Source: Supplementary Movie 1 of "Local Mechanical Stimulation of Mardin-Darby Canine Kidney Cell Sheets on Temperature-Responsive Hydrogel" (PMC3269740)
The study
The authors build a two-part hydrogel, one side collagen-coated PNIPAAm, whose volume responds to temperature below 37 °C, and the other collagen-coated PAAm, which has negligible temperature sensitivity. They use it to apply a local mechanical stimulus to epithelial (MDCK) cell sheets and study cell shape, cell-cell junctions and signalling.

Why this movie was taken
It is part of the description of cells on the PNIPAAm side during a temperature decrease from 37 °C to 32 °C. MDCK cells were plated and cultured for 24 h to form a sheet; this field contains a hole in the sheet. It is a single grey transmitted-light view (apparently phase contrast; not stated for this movie) with no fluorescent marker. Polystyrene beads, 2 µm across, were embedded in the PNIPAAm gel to make its behaviour visible. One frame per minute, with a printed clock from 0 to 22 min; played at 7 frames per second. No scale bar in the frames.

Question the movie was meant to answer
What happens to the shape and attachment of the cells, and to the hole in the sheet, as the temperature is lowered?

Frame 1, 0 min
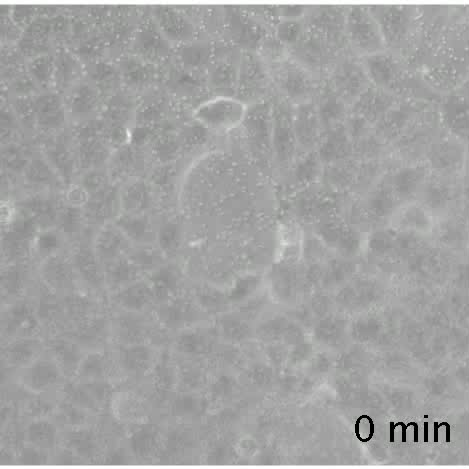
This is a sheet of MDCK cells, a kidney epithelial line, held together laterally by cadherin-based junctions coupled to actomyosin, and held down by integrins gripping the collagen on the gel. From other work, such sheets carry contractile tension, which the substrate adhesions and neighbouring cells balance. A hole interrupts that balance: the cells around it have a free edge, where they may crawl inward, contract as a ring or be pulled back.

PNIPAAm is relatively collapsed when warm and takes up water and swells as it cools toward its transition near 32 °C. Cooling should therefore deform the surface the cells are gripping, testing whether adhesions, junctions or cell shape give way first. The embedded beads report gel movement separately from cell movement.

At the start the sheet is cohesive and well spread. Its cells form a continuous mosaic with faint borders and little phase halo, as expected of thin, flat cells. Beads are visible in the bare gel inside the oval hole, but its edge cells are not all alike. A bright arc bounds the upper left, a bright-edged cell sits on the right, and a dark cell with a bright free border, probably thicker than its neighbours, sits at the lower right. The bright-rimmed outline above the hole encloses a dark interior like that of cell bodies, so it is more likely a thick cell than a second gap. One frame cannot show whether the hole is closing or stable.

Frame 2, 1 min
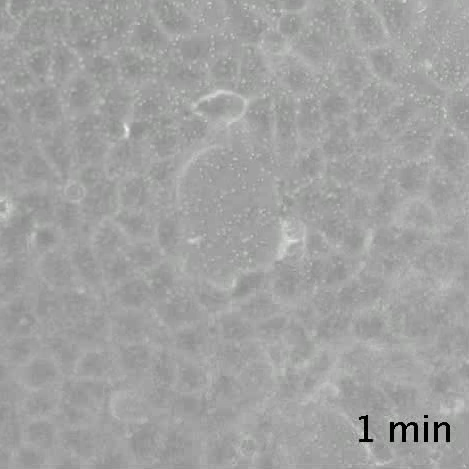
The gel has begun to expand, probably by early swelling of the PNIPAAm as it cools, and the sheet is carried with it rather than peeling. Cells on opposite sides of the field have moved apart by about 2% in both directions, and beads and cells spread by the same amount. Such a radial, evenly shared motion is too coordinated for cells crawling independently. The hole and its smaller neighbour also shift together toward the top of the field, which is more likely stage drift or reframing, since the image border also changed.

The hole keeps its oval outline and has neither closed nor torn open. The bright arc along its upper left and the dark, bright-edged cell at its lower right are unchanged, while the rest of the margin stays low, so the edge cells still appear attached. The cell at the right edge now shows a sharper, forked bright edge, and another border farther out looks more distinct. These cells may be thickening under early strain, but a focus change could also explain it, as the beads look crisper too. One minute is probably too short for much active remodelling.

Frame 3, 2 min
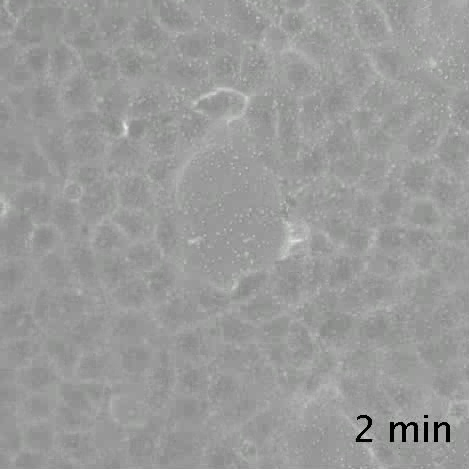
The gel beneath the sheet is probably still swelling, and the cells are stretching with it rather than letting go. Cells and borders on opposite sides of the hole have moved about another 2% apart, and the small outline above the hole has moved away from the cells below it. Divergence along both axes favours substrate expansion over stage drift, which would carry everything one way, though a slight magnification change with focus could contribute.

The hole widens only about as much as the surrounding sheet, so its edge cells are neither retracting independently nor crawling in to close it. Their margin stays low, without a continuous bright rim, which suggests their collagen adhesions still hold. The smaller outline now looks more angular, perhaps because its border is being pulled taut. Some cell borders left of the hole are clearer, but uneven focus on a swelling gel could explain that as well as cell thickening.

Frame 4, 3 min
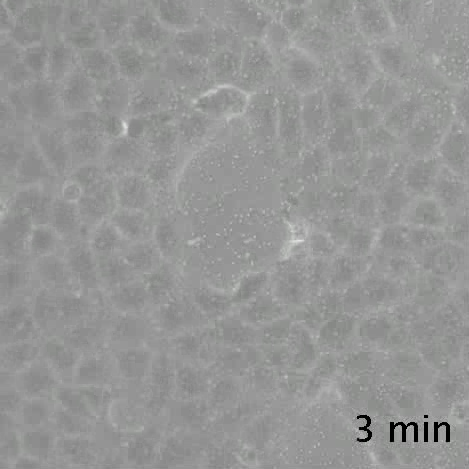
The cells are still riding an expanding gel, and their lateral junctions are holding. Across the hole the sheet stretches by only about another 1%, less than in each of the first two minutes, but along the hole's long axis it still stretches by about 2%, and no gaps have opened between neighbours. The hole shows neither clear retraction nor closure: the forked bright border beside it and the dark, bright-edged cell at its lower right stay in place. The bright arc at its upper left has dimmed, perhaps as its edge cell flattens or simply leaves focus.

Across the sheet, many cells now show darker bodies outlined by sharper, brighter polygonal borders, most obviously above and to the left of the hole. If real, this would mean cells are becoming slightly taller or more domed, perhaps by easing their basal spread while staying joined to neighbours. The beads in the hole also look crisper, however, so better focus could account for much of it. The lower right remains too indistinct to judge. The outline above the hole keeps its cell-like dark interior, but its rim has thinned along the lower left, which may be the first sign of a shape change there.

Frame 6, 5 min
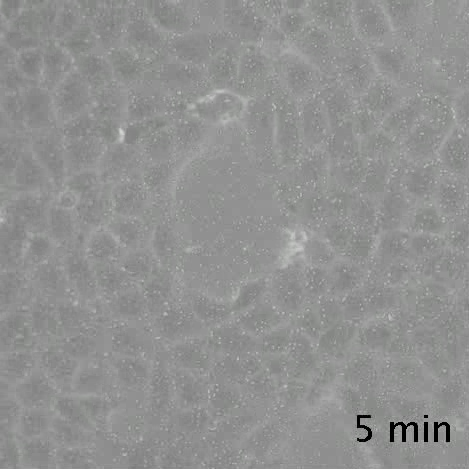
The gel's expansion has slowed sharply, and the sheet still moves with it. After roughly 2% per minute at first, the sheet now stretches by only about 0.5% per minute, or about 1% over these two minutes. The first burst probably reflects the early fall in temperature, though the movie carries no temperature reading. Neighbours remain joined and the hole keeps its size, so lateral junctions and edge adhesions appear to be holding. Everything also shifts downward together at 5 min, which is reframing rather than migration.

The embedded beads show that the gel is changing height relative to the focal plane. Many more are now visible beneath the cells, especially below and to the right of the hole, while those inside it have dimmed. This suggests non-uniform swelling or tilt, though refocusing could contribute. Many cell borders have softened with it, so the sharper polygons at 3 min were probably largely a focus effect, not early doming.

Two structures beside the hole change shape. The cell at its right edge has gone from a forked bright edge to a broader, ragged clump, which may be local contraction or ruffling. The rim of the outline above the hole is breaking into separate bright pieces, so that cell too is probably beginning to fold or contract.

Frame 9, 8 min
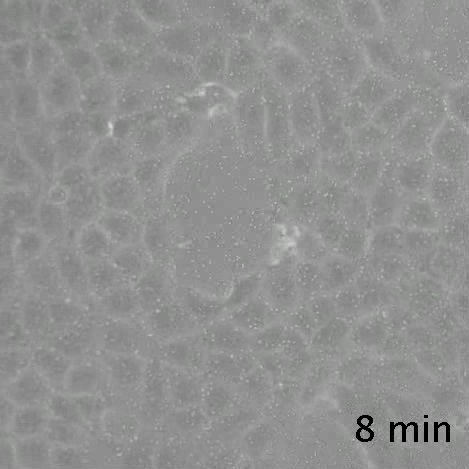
The sheet remains attached to the gel, and the hole neither closes nor tears wider. Most of the displacement is a shared jump between 7 and 8 min that carries cells, hole and clump together, so it is probably drift or reframing rather than migration. Beneath it the gel still expands slowly, and now mostly along the hole's long axis: cells above and below the hole move apart by nearly 2%, while the two sides separate by little more than 0.5%.

The strongest local response is in the structure above the hole. Its rim, already breaking up at 5 min, loses more of its right side, and bright material gathers along its lower side as its dark interior pales. If this is a cell, it is probably folding or contracting as its attachments change. The haze between it and the hole is also fainter than at the start, so the hole's upper edge may be thinning or drawing back. The clump at the hole's right edge persists, so it was not a brief ruffle.

Polygonal borders to the left and the curved lower margin of the hole look clearer, but beads inside the hole have sharpened too, so a focus change is the likelier reason.

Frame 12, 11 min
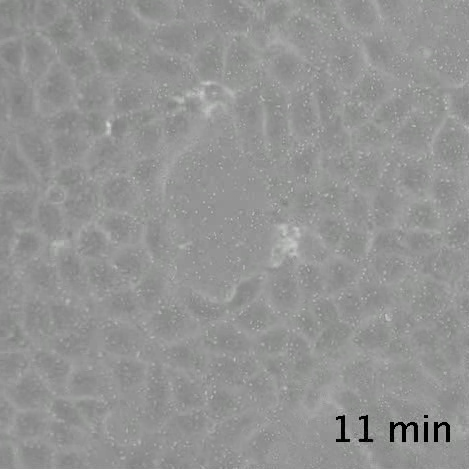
The gel is still swelling slowly and somewhat unevenly, and the sheet follows it without breaking. The sheet stretches by about 1% across the hole and 1.5% along it, with cells at the upper left travelling farthest. The hole lengthens at most slightly, with no sign of closure or tearing, so junctions and most edge adhesions appear to hold.

The main change is in the structure above the hole. Bright material fills in the left of what was an open ring, so that its once dark interior is now clearly brighter than the bare gel. A cell that is contracting, folding or rounding up would thicken in this way, and its lower side has drawn away from the hole. The clump at the right edge persists, a little more compact.

The dark edge cell at the hole's lower right keeps the bright, curved free border it has had from the start. It probably was already thicker than its neighbours, rather than lifting in response to this strain.

A small bright body in the lower right brightens by 10 min and stays; it could be a bleb or debris. Another bright patch left of the hole appears only at 11 min, too recently to interpret. Polygonal borders sharpen gradually, but sheet-wide doming remains unproven because focus still varies.

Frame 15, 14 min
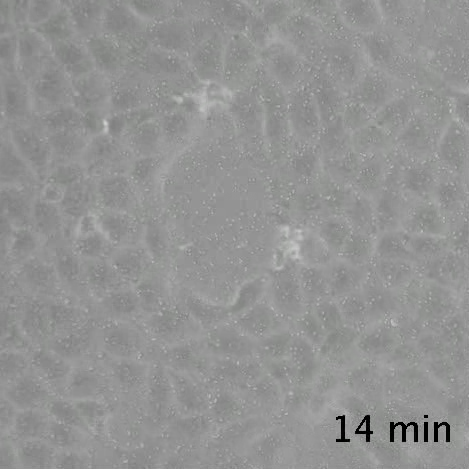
The gel stretches the sheet unevenly in time: between 11 and 12 min it widens by about 1.2% across the hole, more than double the rate just before, then slows again. Beads and cells jump together, so this is the gel moving under attached cells rather than cells migrating. Over the three minutes the two sides of the field separate by about 2% and the long axis gains about 1.4%. The hole lengthens only slightly and does not close, so junctions and most edge adhesions seem to hold.

The structure above the hole finishes filling in on its left and becomes more compact, mainly by 12 min, which fits a cell continuing to contract or fold; part of its right side still looks like an open loop. The clump and the thick lower-right edge cell persist.

The bright patch noted left of the hole at 11 min is gone by 12 min, so it was not a lasting cell response. A border between cells nearby brightens at 12 min, with a dark pocket beside it, and stays. It may mark local buckling or contraction, or the same loose material resettled. No sheet-wide rounding is evident.

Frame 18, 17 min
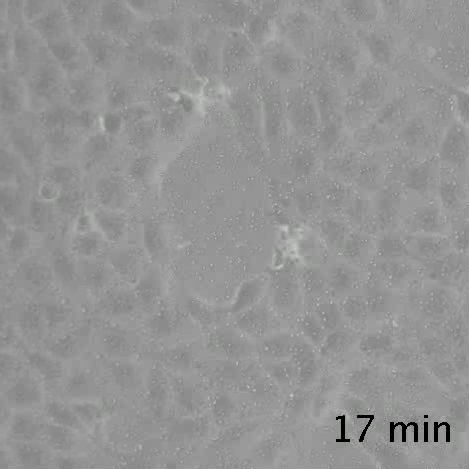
The cells are still being carried by a slowly expanding gel, and they stay joined. The sheet gains about 1.4% across the hole and nearly as much along it. Cells left of the hole move outward while those on the right barely shift, but that is the stretch plus a small drift of the whole field to the left, not a one-sided response. The hole's left edge follows its neighbours, so the hole widens slightly at most, without tearing or closing. Its lower margin has slipped back a little relative to the beads in the gel beside it, so the edge cells there probably do not grip perfectly.

The structure above the hole becomes star-shaped, with bright arms running between small dark bodies. Contracting or folding cells probably pull on shared borders there, so the simple ring-filling described at 14 min looks incomplete. The haze that once lay between it and the hole has almost gone, so the bare area now reaches close to its base.

Left of the hole, the border spot seen since 12 min encloses a compact dark pocket, which favours a thickening cell over loose debris. The brighter spot to its upper side has had a dark body beside it since early in the movie and is not a new response. Beads have faded, so focus may exaggerate the contrast. The lower-right edge cell keeps its bright margin, and most of the sheet remains spread.

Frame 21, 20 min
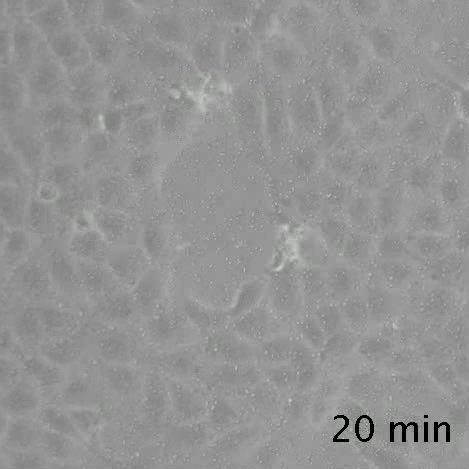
The gel gives one abrupt stretch along the hole's long axis: between 18 and 19 min the sheet lengthens by about 2.4% in that direction but only about 0.3% across it, then hardly moves by 20 min. Cells and beads jump by the same amount, so the sheet is carried by the gel. The unequal stretch argues against a simple magnification change. Uneven release of a constrained, swelling gel is one possible cause; a longer gap between exposures is another. Neighbours stay joined through it, and over the whole interval the long axis gains about 3%. The hole lengthens with its surroundings, and its lower edge cells neither close it nor let go.

Many cells now show darker bodies within more continuous polygonal borders, especially on the left and below the hole. This fits cells becoming slightly taller while their junctions hold. But the beads also sharpen over the same minutes, so refocusing explains at least part of it.

Above the hole, the dark bodies shrink as bright material fills in between them and a small rounded knob forms on one arm, suggesting further folding or contraction. The dark pocket at the left-hand border spot looks weaker, so thickening there is less certain than I suggested at 17 min.

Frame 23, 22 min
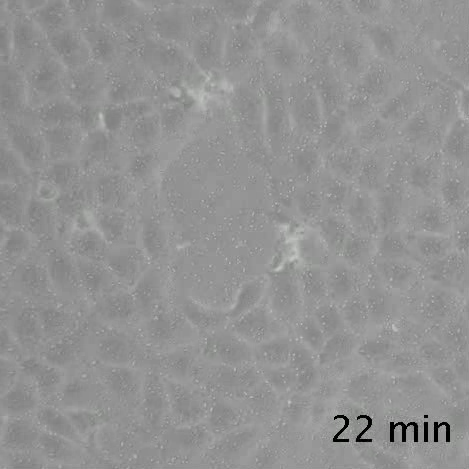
The gel has nearly stopped stretching the sheet sideways, with only about 0.3% in two minutes, but the long axis of the hole still gains about 0.5% per minute, much as it did before the jump at 19 min. Swelling has slowed since the first minutes, yet it has not clearly reached balance at the lower temperature.

The hole keeps its outline, and the lower-right edge cell keeps its curved, bright margin. Borders just below the hole and to its left look slightly more continuous. Beads in the hole sharpen while the small ring left of it blurs, so the focal plane has moved relative to the sample and real thickening remains uncertain. Fine dark gaps fade in the structure above the hole and at the left-hand border spot, perhaps from the same focus change rather than further contraction.

By the end, the sheet has stretched with the gel by about 13% across the hole and 18% along it, with local folding or contraction, but no visible detachment of the sheet, no tearing between neighbours and no closure of the hole. Lateral junctions and most basal adhesions have apparently tolerated this strain.

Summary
MDCK cells are joined laterally by cadherin junctions and held to the collagen-coated gel by integrins, so a gel that changes volume can deform the whole sheet. PNIPAAm takes up water as it cools, and the sheet moved as expected for a swelling gel beneath it. Cells and embedded beads spread apart by the same amount: about 5% in both directions by 3 min, then roughly 0.5% per minute or less, reaching about 13% across the hole and 18% along it by 22 min. Two steps interrupted the slow phase, one mainly sideways at 11–12 min and one almost purely along the hole at 18–19 min. Neighbouring cells stayed joined, and most stayed spread.

Local changes were superimposed on this stretch. The cell at the hole's right edge became a ragged clump by 5 min. The ring above the hole began to break up by about 5 min, filled in mostly between 8 and 12 min and was star-shaped by 17 min. The dark, bright-edged cell at the hole's lower right was there from the start. Focus changes leave sheet-wide thickening unproven.

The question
The movie answers this partly. Most cells stretched with the gel, so their adhesions and junctions largely held, while a few apparently contracted or folded. No sheet detachment or tearing between neighbours is visible. The hole did not close. It widened by nearly 20% and lengthened by about 25–30%, a little more than the gel, although its upper margin is faint. Relative to beads in the gel, its left margin slipped outward slightly in the first 3 min and its lower margin crept outward by about 5% of the hole's original length, while the upper-left margin stayed put. It therefore mostly opened with its substrate, with some extra retraction of edge cells. Transmitted light cannot show basal adhesions or reliable cell height. In the companion movie of cells on PAAm beside the junction, the sheet stretched by only about 3% in one direction and under 0.5% in the other by 9.5 min, against about 7% and 9% here at a similar time. That supports the PNIPAAm, rather than cooling itself, as the source of strain, although the two fields differ in more than the gel. Another PNIPAAm gel changed volume by roughly 10% between 33 and 37 °C while a non-responsive gel did not (PMC5979304).

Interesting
The small ring above the hole collapses while the large hole enlarges, and the haze between the two fades until the bare area reaches close to its base. Its interior began darker than the bare gel, so a contracting, folding or extruding cell is likelier than a small gap closing by an actomyosin ring. I am confident of the collapse, but not of its cause. Confocal imaging of membrane and actin, with and without blebbistatin, would separate these possibilities.

The hole's lower margin moved outward relative to the beads beside it. Edge cells, lacking a neighbour on one side, may slip or retract under sheet tension. Confidence is moderate, because the slip is only a fraction of a cell width and the margin's contrast changes with focus. Labelled paxillin at the edge would show whether adhesions slide or the margin simply draws back.

Strong shape changes are sparse and start at different times: the clump and ring by about 5 min, and a border left of the hole at 12 min. Weakly attached or highly contractile cells may respond first, or gel strain may be locally uneven. Confidence is moderate. Mapping bead strain alongside myosin and E-cadherin reporters would test this.

